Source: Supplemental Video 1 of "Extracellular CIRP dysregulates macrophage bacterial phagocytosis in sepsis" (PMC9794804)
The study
The authors ask whether extracellular cold-inducible RNA-binding protein (eCIRP), a damage-associated molecule released in sepsis, affects how macrophages handle bacteria, using septic mice, mouse peritoneal macrophages and the mouse macrophage line RAW 264.7.

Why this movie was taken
It follows the phagocytosis assay live. RAW 264.7 cells were pretreated for 20 h with PBS (control, left panel) or recombinant mouse CIRP (rmCIRP, 1 µg/ml, right panel); opsonized pHrodo-labelled E. coli (5 × 10^7/ml) were then added. Green is the cell membrane; red is pHrodo-labelled E. coli, a dye whose fluorescence increases strongly in acidic surroundings such as a phagosome fused with a lysosome. Nikon Eclipse Ti time-lapse, 37 °C, 1 image per min for 1 h. Each panel has its own clock and a 10 µm scale bar. The clocks are not always in step: in the last frame the left reads 0 min and the right 54 min. Background and contrast differ between panels, and the right panel's background is grey in the first frame.

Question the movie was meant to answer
What happens to the labelled bacteria around and in macrophages over about an hour, and does it differ between PBS- and rmCIRP-pretreated cells?

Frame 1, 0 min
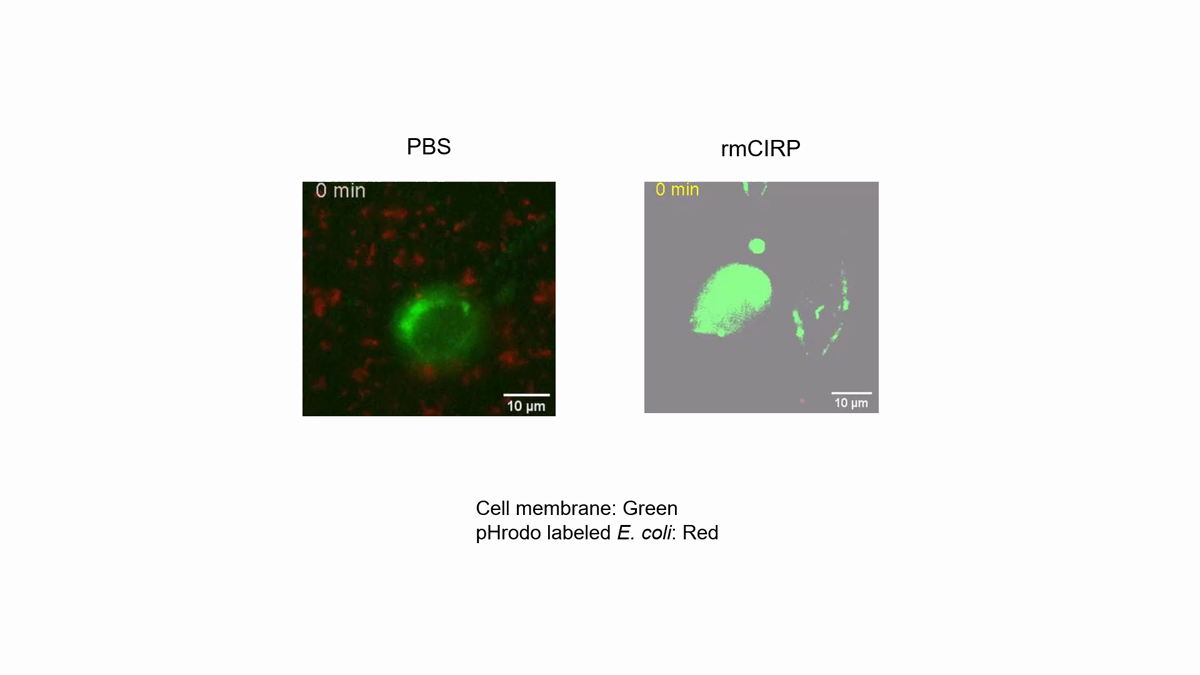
Macrophages clear bacteria by engulfing them, and this assay follows that process from contact to acidification. Opsonins coating the E. coli normally engage Fc or complement receptors, depending on the opsonin. Receptor signalling then drives actin to push membrane around the bacterium and seal it into a phagosome. Proton pumps and lysosome fusion acidify that compartment, so pHrodo should brighten after uptake, while bacteria outside at neutral pH stay dim. The experiment asks whether 20 h with rmCIRP, long enough to alter gene expression and the cytoskeleton, changes capture, engulfment or acidification. In other work eCIRP signals through TLR4 and TREM-1.

At the start, the PBS macrophage is rounded, its membrane label forming a ring that is stronger along one side. Many dim bacteria and small clumps surround it, a few near its edge, but none is clearly inside, so this cell appears to be at or before first contact. The rmCIRP-treated macrophage is tapered, possibly spread or polarized, with a small membrane-labelled body beside it and partial outlines of what are probably neighbouring cells. Only one faint pHrodo speck lies away from it. Its saturated membrane signal and grey background could hide dim bacteria, so neither bacterial supply nor uptake can yet be compared between the treatments.

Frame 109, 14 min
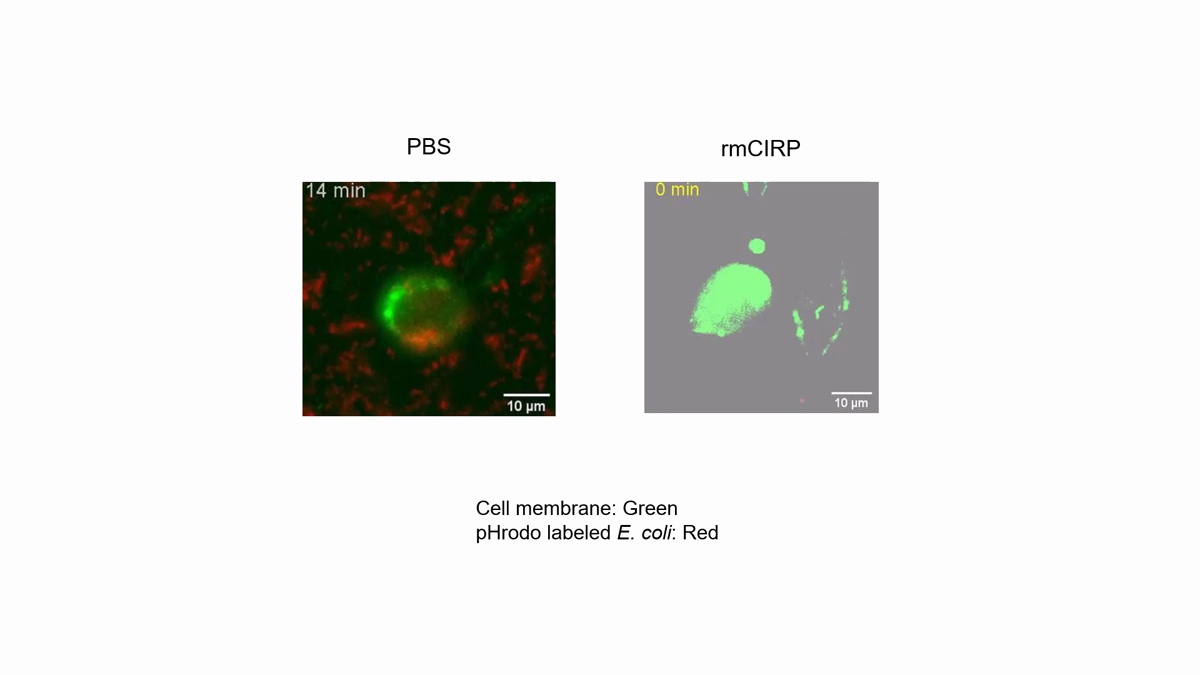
The PBS macrophage is probably engulfing E. coli and starting to acidify them. pHrodo signal builds at one margin of the cell, away from its strongest membrane label and where a faint bacterial signal already lay at the start. It is faint at about 4 min, distinct by 7 min, and by 14 min a bright patch overlaps the membrane label, with a weaker haze across the cell body. In other macrophages, proton pumps acidify new phagosomes within minutes of sealing, which fits this pace. A blurred strand of bacteria beside the cell becomes continuous with this margin by about 7 min, so the cell may be gathering a whole clump here.

Bacteria outside stand out more strongly over the first 10 min, probably as they settle, then stay level while the patch keeps brightening. Settling alone therefore cannot explain the later rise, although some of the patch may still be bacteria bound to the surface or lying above or below the cell. On the opposite, membrane-rich side, one bacterium has sat on the edge since the start; from about 12 min a spot lies 1.5 to 2 µm further in, the first hint of a single engulfment, though one image per minute cannot prove that it is the same bacterium.

The rmCIRP panel is still held at 0 min, so its unchanged cell says nothing about slower uptake.

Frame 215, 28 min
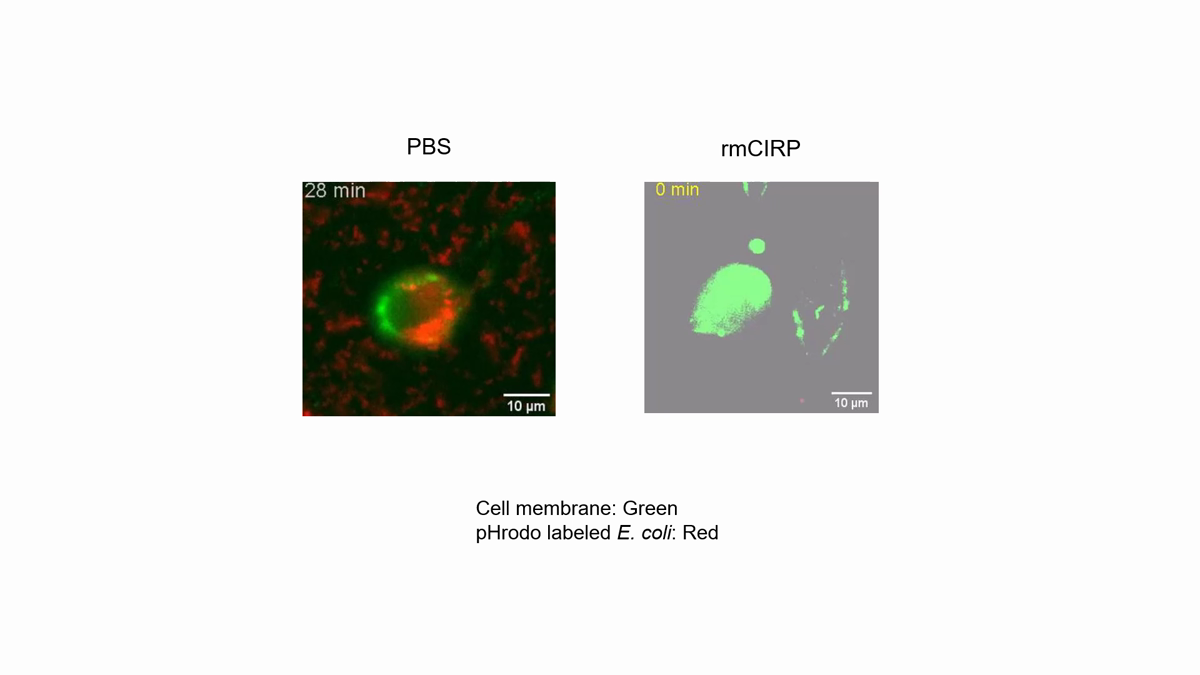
The PBS macrophage is now acidifying a growing load of ingested E. coli. Its total pHrodo signal roughly doubles between 14 and 28 min. The patch brightens steadily, then extends from the original margin along the adjacent side, forming a crescent opposite the strongest membrane label. Bacteria outside stay as dim as before, so continued settling cannot easily explain the rise; this strengthens the case for uptake and acidification.

One spot comes close to showing a single capture. The spot that had moved in from the membrane-rich edge lies about 4 µm further in than its starting place by 16 min, then about doubles in brightness by 18 min and stays bright. Inward movement followed by brightening is the order expected of engulfment and then acidification, though the minute steps leave its identity uncertain. Several more spots lie along the cell edge by 28 min, suggesting capture at more than one site.

The crescent probably combines new phagosomes with older ones becoming more acidic through proton pumping and lysosome fusion. A thin, faintly membrane-labelled process with a small swelling has lain beside the cell since the start; from about 20 min it also carries pHrodo signal, so bacteria are probably bound to it or inside it. It could belong to this cell or to a neighbour outside the view.

The rmCIRP panel remains at 0 min, so no comparison is possible yet.

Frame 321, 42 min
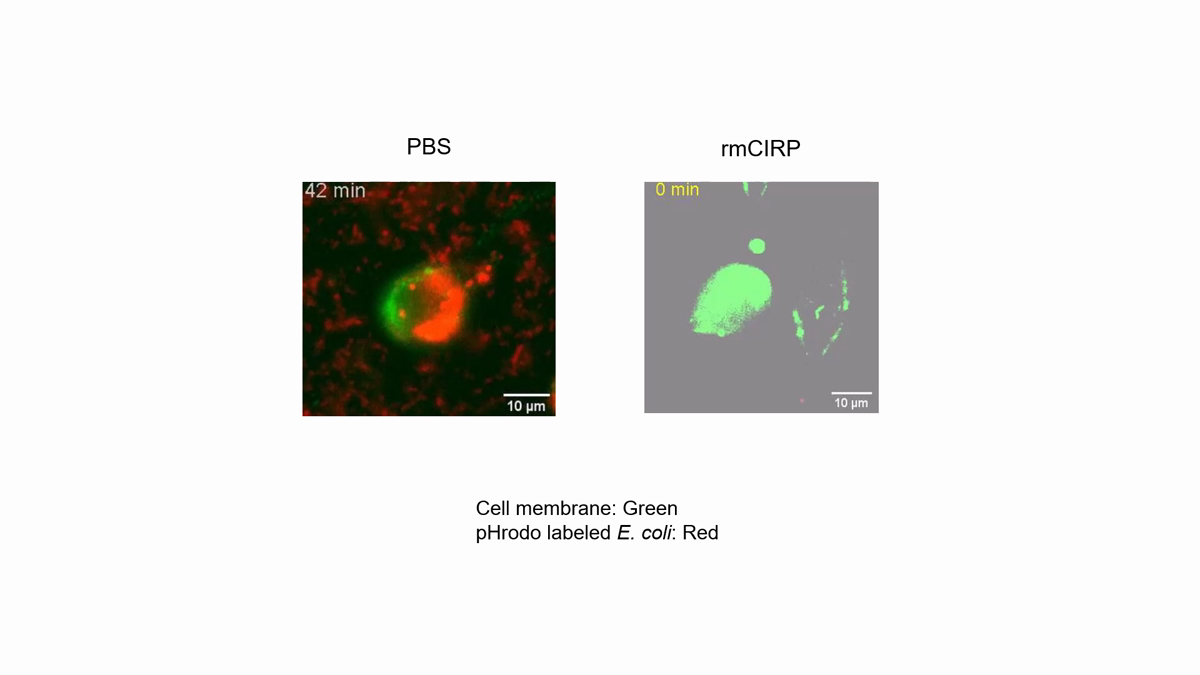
The PBS macrophage keeps loading and acidifying E. coli, and its phagosomes now crowd into one half of the cell. Between 28 and 37 min the patchy pHrodo crescent brightens and merges into a thick, almost continuous band, which then extends further along the margin by 42 min. Bacteria outside stay mostly dim, so the rise again fits phagosome acidification. In other macrophages, dynein carries maturing phagosomes along microtubules toward lysosomes (PMC4752818) and the region around the nucleus (PMC5719076); such clustering could build this band beside the dimmer central region, which is probably the nucleus.

The pHrodo signal on the neighbouring process fades by about 35 min, but its membrane label persists, so the process has not withdrawn. Along the same line a few pHrodo bodies show from about 38 min, and by 41 to 42 min they form a bright row reaching the cell margin. Their appearance over several minutes fits bacteria gathering or acidifying on or in a pre-existing process, although focus may contribute. Another bright spot appears in the membrane-rich half.

The rmCIRP panel still reads 0 min.

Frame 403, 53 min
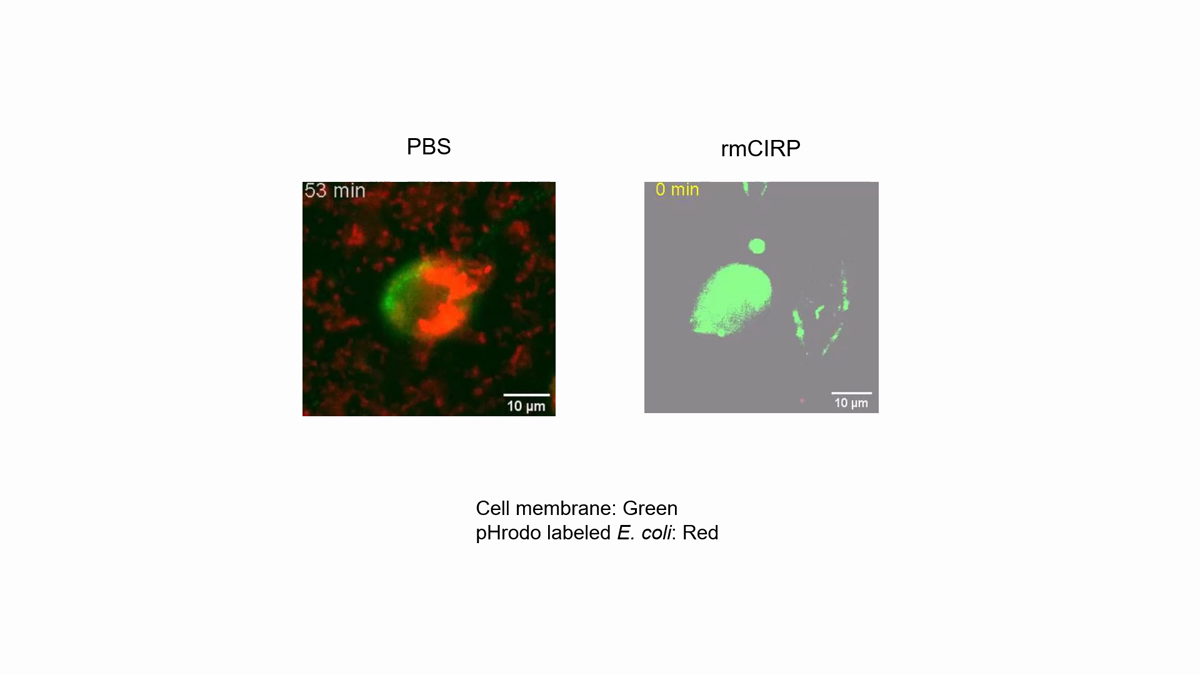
The PBS macrophage is joining the outlying bacteria to its main phagosome load. At 42 min a narrow gap still separated most of the row of bright pHrodo bodies from the band. From about 47 min the gap fills, and by 53 min the band runs into the row, giving the round cell a pointed corner. The outermost bodies move little, so the cell more likely widened a protrusion around them, or filled it with phagosomes, than simply reeled them in. Their persistence makes a brief focus change less likely, though bacteria bound outside the membrane remain possible.

The band also becomes lobed and curves around the dim centre, probably as phagosomes shift, cluster or fuse beside the nucleus. The bright spots in the membrane-rich half fade by about 47 min; they may have joined the cluster or left focus. The band is near saturation, so further acidification is hard to judge.

The rmCIRP panel still reads 0 min.

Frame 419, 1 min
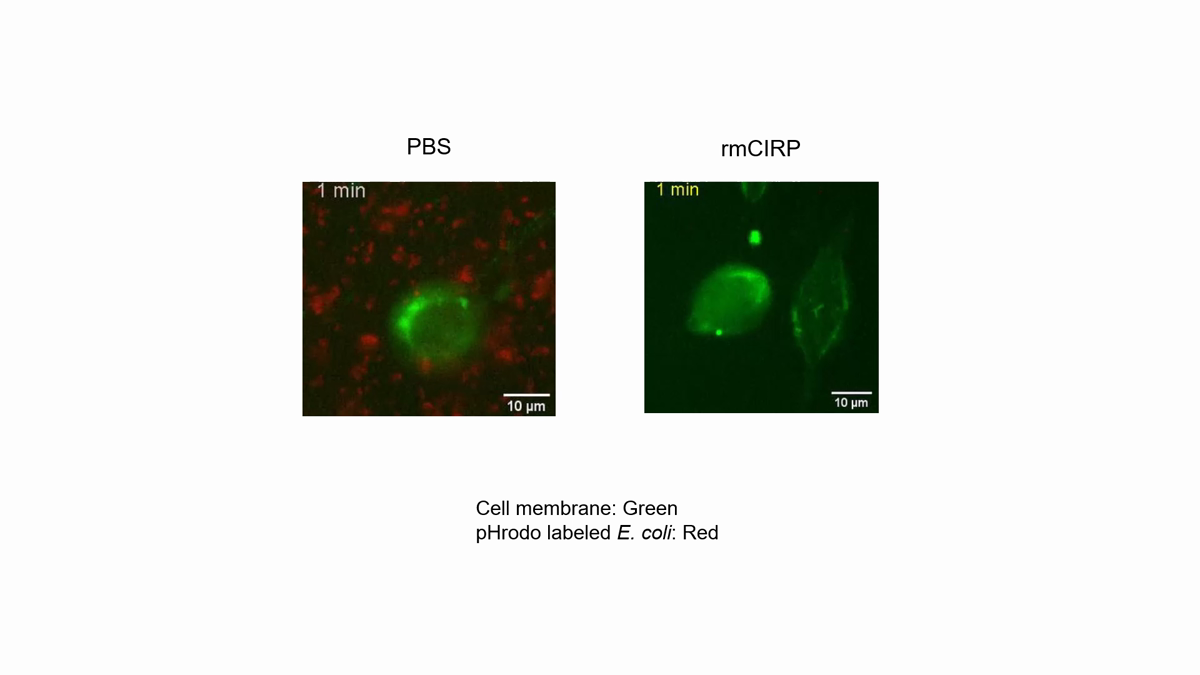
The movie has restarted, so the PBS macrophage's loss of pHrodo signal is not degradation or expulsion of its bacteria. Both clocks now read 1 min, and the rmCIRP cells can be followed for the first time.

The rmCIRP-treated macrophage is polarized in outline, with membrane label concentrated along its broad end, probably ruffled or folded membrane, and a bright membrane spot near its tapered end. The partial outlines noted earlier belong mainly to a spindle-shaped neighbour with thin processes at both ends and patchy membrane label along its sides. TLR4 ligands can make RAW 264.7 cells spread, so rmCIRP may have remodelled their actin, but shape also varies among untreated cells.

Neither rmCIRP cell contains visible pHrodo signal, as expected this early. However, bacteria already surround the PBS cell and are almost absent here, even without the grey background. Fewer bacteria, different focus or display settings could explain this, and any of them could bias the uptake comparison.

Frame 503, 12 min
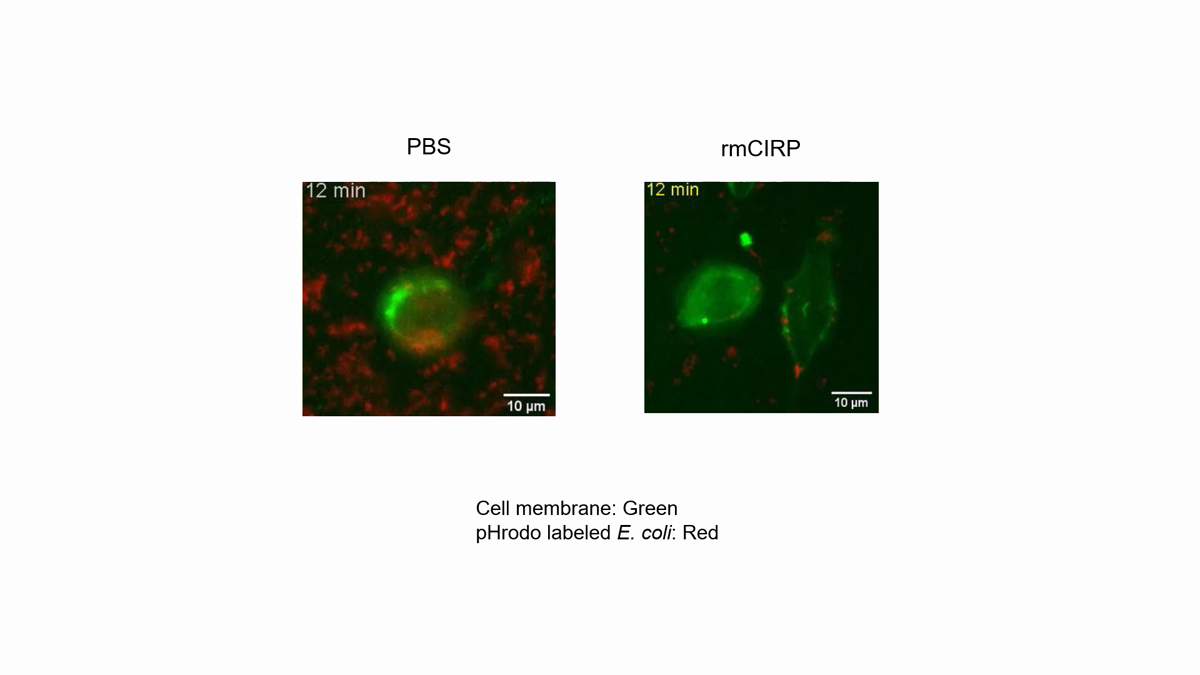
The rmCIRP-treated macrophages are now meeting E. coli, and the spindle-shaped cell captures most of them. Sparse bacteria become visible across the field between 3 and 4 min, all at once and together with a display change, so their arrival cannot be timed. The spindle cell gains pHrodo signal at one tip from about 5 min (the first tip) and at the opposite, second tip from about 8 min. A bacterium touching the margin away from the tapered cell comes to lie against it by 8 to 9 min, and discrete spots line the near side by 12 min.

The second-tip cluster moves about 3 µm toward the cell body between 8 and 12 min, while a free clump close by stays put. The cell is probably drawing it in along its thin process, by rearward actin flow or retraction. In other macrophages, filopodia hold E. coli until a lamellipodium can lift them (PMC3791455). The spots still lie at the margin, so surface binding and early phagosomes cannot be told apart.

The tapered neighbour shows only a few faint specks at its edge. Its membrane label becomes more even around the outline, perhaps as ruffles relax, though focus may contribute.

The replayed PBS macrophage already has a broad pHrodo patch by 10 to 12 min, but about four times as many bacteria are visible per area around it. Reduced encounter could explain the rmCIRP lag as readily as impaired engulfment or acidification.

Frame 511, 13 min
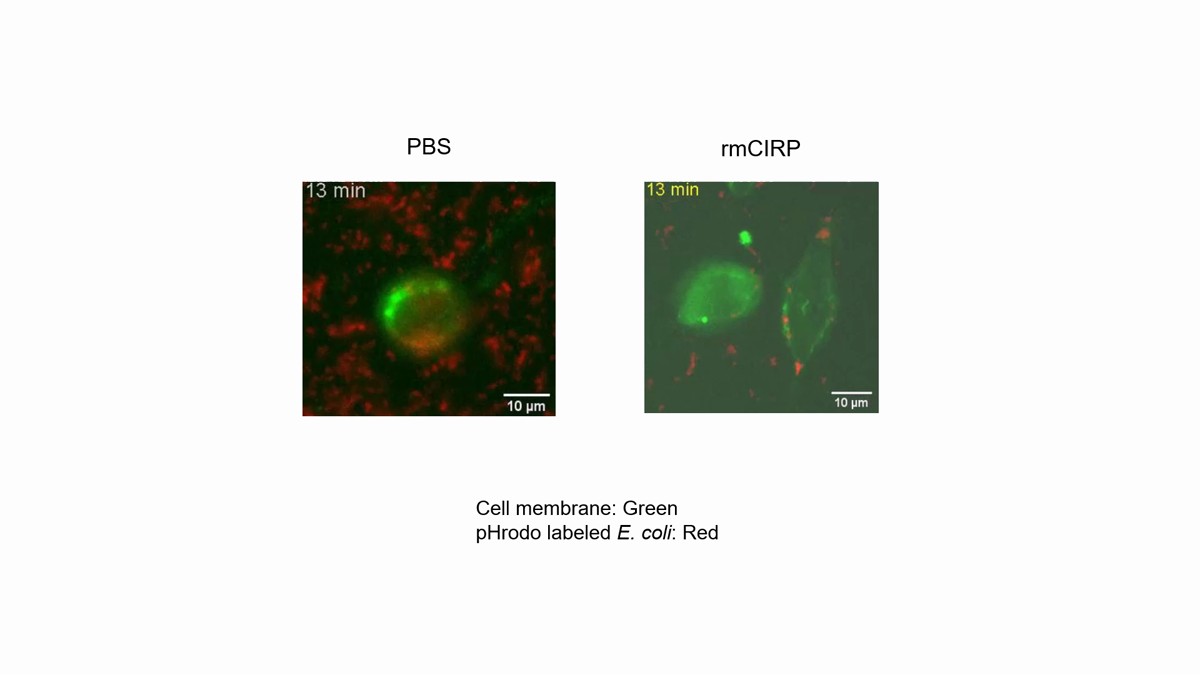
The rmCIRP-treated macrophages are holding the bacteria they have caught, with no clear new uptake in this minute. On the spindle-shaped cell, the pHrodo spots stay at both tips and along the same side, while several free bacteria nearby shift or change outline. That persistence favours attachment, probably through opsonin receptors, over bacteria drifting past. It does not show that the membrane has closed around them, because bound bacteria and young phagosomes at the margin would both stay put. The second-tip cluster has almost stopped after its earlier inward movement, shifting only about half a micrometre, so any pulling along that process is intermittent. The tapered neighbour still carries only a few faint specks at its edge.

The grey background has returned across the whole rmCIRP panel, so the display scaling probably changed and small brightness differences cannot be read as acidification. The PBS macrophage keeps its broad pHrodo patch, essentially unchanged over this minute.

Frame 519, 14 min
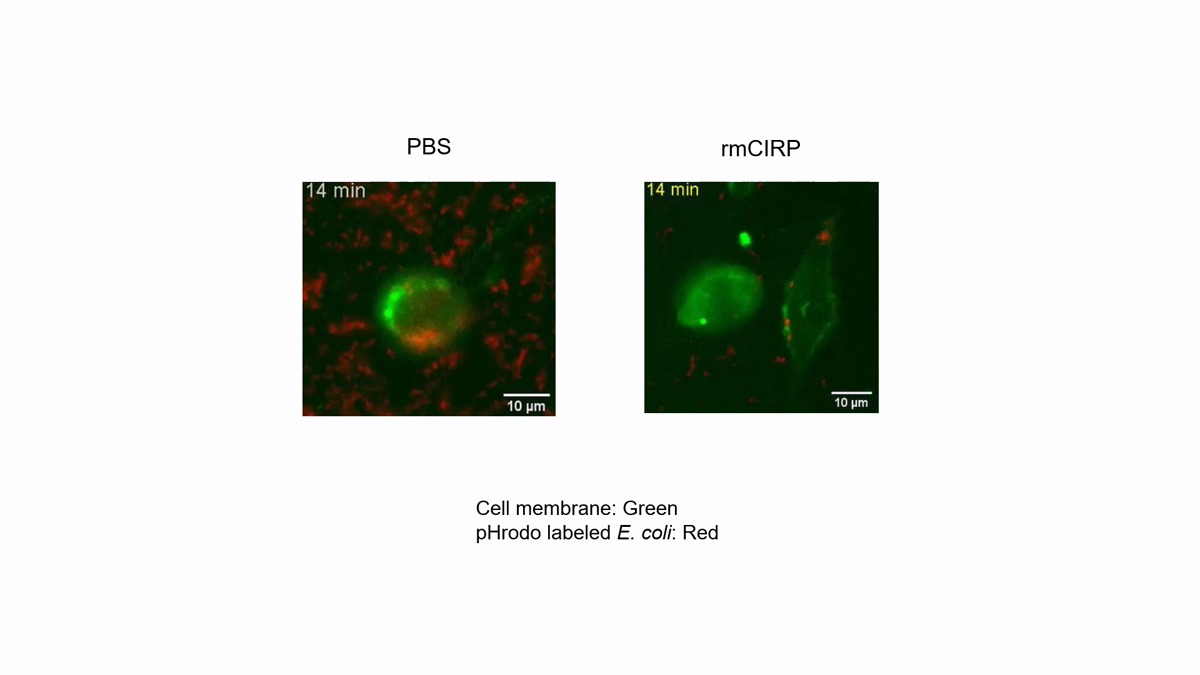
The spindle-shaped rmCIRP-treated macrophage probably still holds its E. coli, although one pHrodo cluster drops out of view. The bright cluster at the second tip almost disappears within this minute, and the fainter spots along the margin away from the tapered cell fade with it. The first-tip cluster and the near-side spots stay in place. The display has darkened again, but that alone should not erase one bright cluster and spare the others. Two separate sites fading together fits part of the cell leaving the focal plane better than bacteria letting go independently at each site, and the membrane at that tip is also indistinct. Detachment cannot be excluded, because bacteria bound only at the surface could be lost. A sealed, acidifying phagosome that stayed in focus should have kept or gained signal. The near-side spots and the first-tip cluster remain the better candidates for stable binding or early uptake.

The tapered neighbour's edge specks look fainter, within what the display and focus changes could cause. The PBS macrophage retains its pHrodo patch, still concentrated along one margin.

